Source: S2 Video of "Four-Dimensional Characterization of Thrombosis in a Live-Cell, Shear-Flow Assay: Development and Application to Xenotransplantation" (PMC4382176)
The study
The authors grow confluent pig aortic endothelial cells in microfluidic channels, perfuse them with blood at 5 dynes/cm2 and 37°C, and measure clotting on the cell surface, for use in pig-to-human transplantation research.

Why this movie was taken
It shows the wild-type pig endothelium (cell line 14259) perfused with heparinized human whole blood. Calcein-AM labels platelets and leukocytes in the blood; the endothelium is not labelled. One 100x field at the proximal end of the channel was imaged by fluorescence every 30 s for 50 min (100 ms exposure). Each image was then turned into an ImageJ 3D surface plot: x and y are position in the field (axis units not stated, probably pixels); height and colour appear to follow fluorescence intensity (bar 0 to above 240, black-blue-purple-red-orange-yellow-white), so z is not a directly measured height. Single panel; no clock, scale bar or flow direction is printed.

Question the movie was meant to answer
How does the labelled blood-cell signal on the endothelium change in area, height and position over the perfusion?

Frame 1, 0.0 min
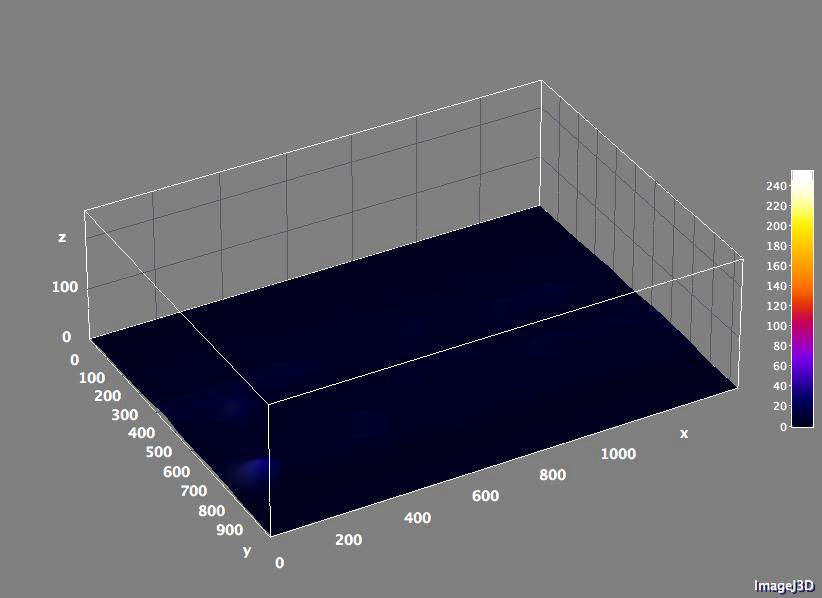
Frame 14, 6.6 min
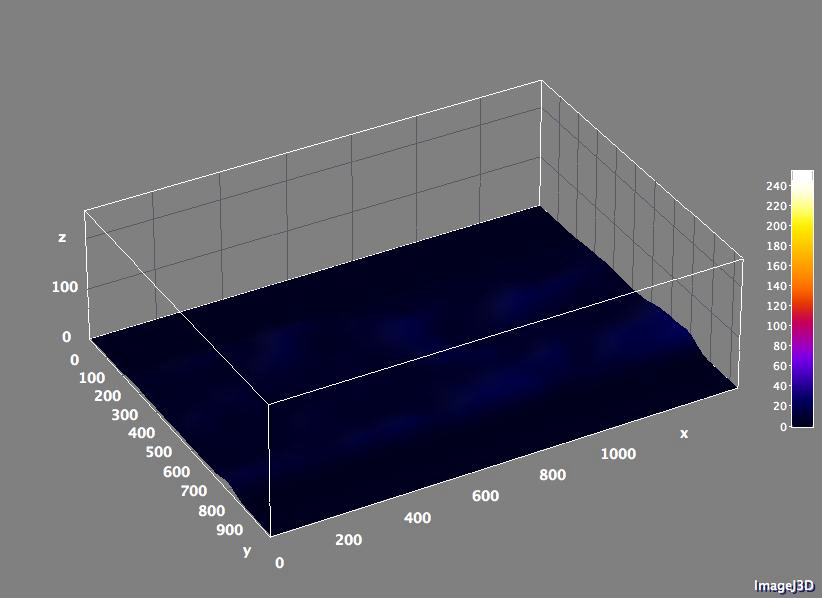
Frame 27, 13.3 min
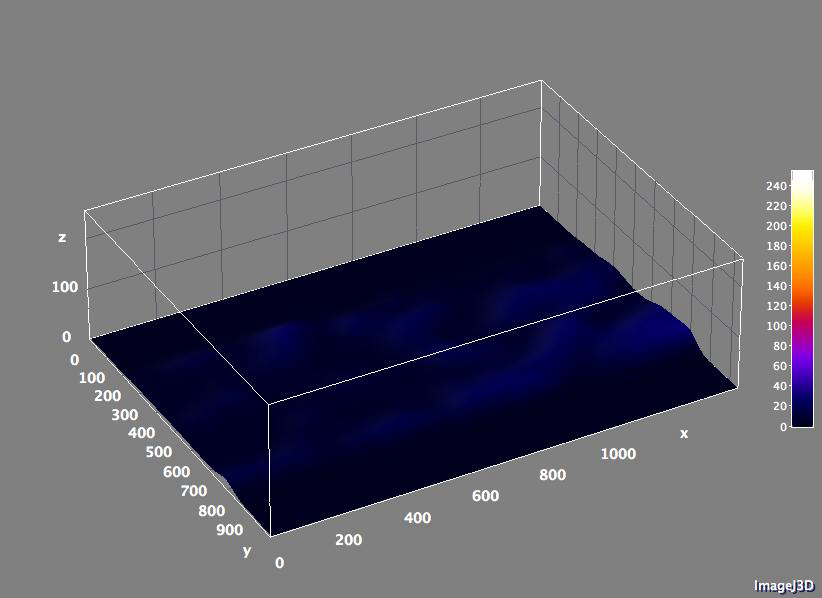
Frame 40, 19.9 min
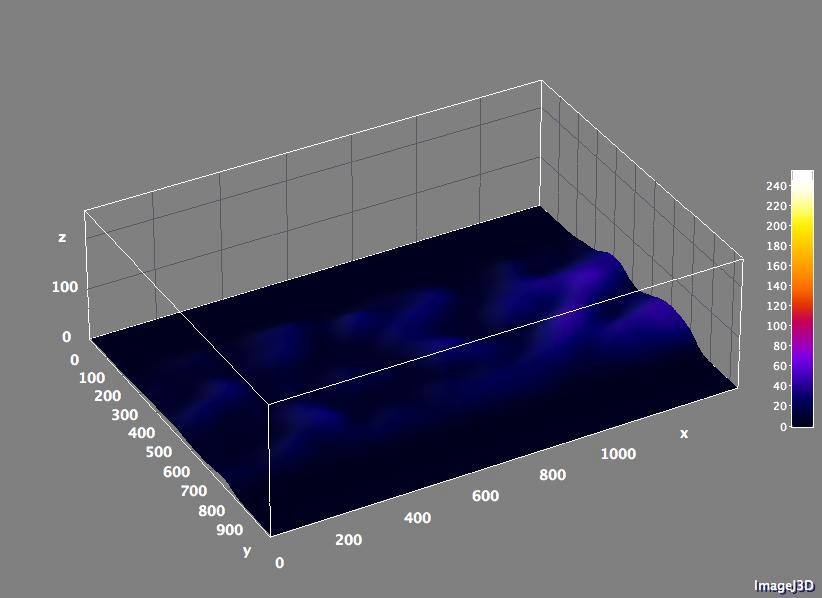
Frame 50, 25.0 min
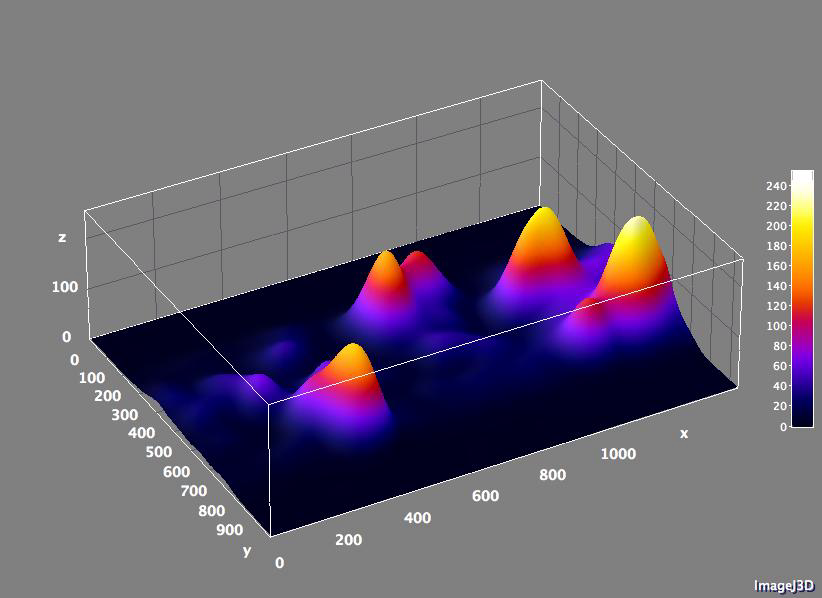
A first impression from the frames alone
Bright cells pass for many minutes before any is held, suggesting a late switch in capture. Streaks at 5.6, 7.1, 9.2, 10.2 and 17.9 min vanish by the next image, whereas the first bright mass appears by 20.9 min and stays. A 100 ms exposure every 30 s samples under 1% of the time, so five sightings imply far more unseen passages, very roughly hundreds if one crosses the field in about 0.3 s as the streak length suggests. A moving cell also spreads its light along its path, so these objects are intrinsically bright compared with the dim carpets. Supply of bright cells therefore existed before lasting capture, and the wall or its platelet layer may have become competent at about 20 min. That last step is inference, since streaking cells could be out of reach of the wall.

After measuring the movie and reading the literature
Passing clot fragments precede lasting clot capture
For about 20 minutes bright, fast bodies, at least some of them probably clumps of blood cells, streak past without staying; then whole clumps start to lodge, after platelet deposits have grown steadily and flow has slowed, so a sudden change in the vessel wall is possible but not shown.

The decisive tests cannot be run on these movies: one 100 ms image every 30 s does not give the chance that a body touching the wall is held, nothing stains its identity, and only one field per genotype is available. What follows is a sequence seen in two channels, not a proven cause.

S2 is a smoothed plot of S1, and S1 shows what the plot hides. All five reported streaks are real. After cleaning there are 32 bright ones in the 41 frames before capture, arriving steadily (6, 8, 10, 8 per block). The 27 long unclipped ones move at 1.7-3.0 mm/s, against about 0.6 mm/s expected 5 um from the wall; two faint short candidates exist, and shorter ones would be missed. So most passers seen say nothing about failed sticking. The brightest are too rare and bright to be ordinary leukocytes and fit aggregates, which the authors presume to be emboli. Their origin was not observed.

The first held mass, at 20:30, is 97 x 65 um, the next 127 x 79 um; each appears within one interval. All five large landings up to frame 48 fall in frames 42-48. Late lasting capture is therefore real in this field. Yet the wall holds platelets from the first frame, a saturated object is held briefly in frames 1-2, and covered area reaches 42% before the first mass. Bright area grows with lengthening doubling times at three thresholds, although the most saturated level steps at frame 42. Another WT channel has a bright mass by 10 min.

Flow slows first in both channels, by 27% in WT and 47% on GalTKO cells, and the trend survives allowance for lateral position, brightness and width. Whether slowing helps capture, or merely reports clot elsewhere, is untested; passers' height could not be measured.

Raised anchors are not established. One WT mass lodged exactly on a growing blurred spot that an earlier mass had grazed, and a GalTKO mass paused beside such a spot. But over five WT landings blurred spots were no commoner than chance (3 seen, 2.7 expected), and at least one early spot had caught nothing by frame 20; GalTKO (3 against 0.7) rests on four events, two of them growth.

Supply is unsettled: none of 32 WT passers matched the held masses, whereas two GalTKO passers of 2,500k or more went by over 20 frames before lasting capture. A switch remains possible (about 15%); gradual change with falling flow is the simpler reading (about 60%).

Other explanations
(a) Wall-wide switch near 20 min (about 15%). For: 0 large landings in 41 frames, 5 in the next 7; step in saturated area at frame 42; bright passers arrive at a steady count beforehand. Against: smooth growth at lower thresholds, capture in frames 1-2, a different WT channel (Fig 1A) with a bright mass by 10 min, later onset in S3.
(b) Supply of larger or stickier aggregates rises (about 20%, can add to the best explanation). For: 0 of 5 brightest WT passers come before frame 15 (chance about 0.12, my arithmetic) and 0 of 32 match the held masses in summed light. Against: count of bright passers is steady (6, 8, 10, 8); in S3 passers of 5,045k and 2,506k came over 20 frames before lasting capture.
(c) Passers simply out of reach of the wall: fits most measured bodies and removes the inference that they touched and failed to stick. Height is model-dependent (minimum 7-12 um, median 11-20 um) and slow bodies below about 70 px are under-detected. Compatible with the best explanation.
(d) Single leukocytes: unlikely for the brightest; about 86 should be in the field at once against 0.8 bright streaks per frame. Red cells may hide deep leukocytes, and faint streaks may be leukocytes; identity was not stained.
(e) Display, drift or splicing artefact: rejected; seen in source images, no duplicated frames. The rendering does hide most streaks.

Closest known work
Nearest is PMC4382176 (opened), the source: presumed emboli, filtered. Left as new: the passage count, the streak speeds, and the slowing before lasting capture in 2 of 2 channels.
PMC12687593 (passages opened): simulated VWF-platelet aggregates form near the wall and lift into the bulk flow. Same: aggregates away from the wall. Differs: simulation, higher shear, no capture on endothelium.
PMC11187140 (passages opened): collagen-induced aggregates in flowing blood adhere to endothelial cells. Same: preformed aggregates stick. Differs: endpoint counts.
PMC6647484 (passages opened): platelet-leukocyte aggregates adhere to activated endothelium, reduced by P-selectin blockade. Differs: bacterial stimulus, no passage-to-arrest timing.
PMC6915557 (abstract only): aggregate sizes on endothelium on a chip.

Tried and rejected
Raised-anchor test, two ways: brightness rank of landing footprints (WT 0.40-0.88; GalTKO 0.81-0.98) and blurred spots per footprint (WT 3 seen, 2.7 expected; GalTKO 3 seen, 0.7 expected). Not supported in WT, so no longer part of the main claim. First automatic streak list mixed in edge glints, puncta and duplicates; replaced by the cleaned list. A first run of that check failed on a syntax error. A vertical-median step missed very wide streaks, re-measured in a check. Speed trend could have come from lateral position, brightness or width; partial correlations and the middle half alone say not. Vertical height of the passers could still drift with time and was not measurable. Not run because no data: high-speed imaging, identity stains, inlet imaging, flow-controlled replicate. Seven literature searches found no closer study; this is limited.

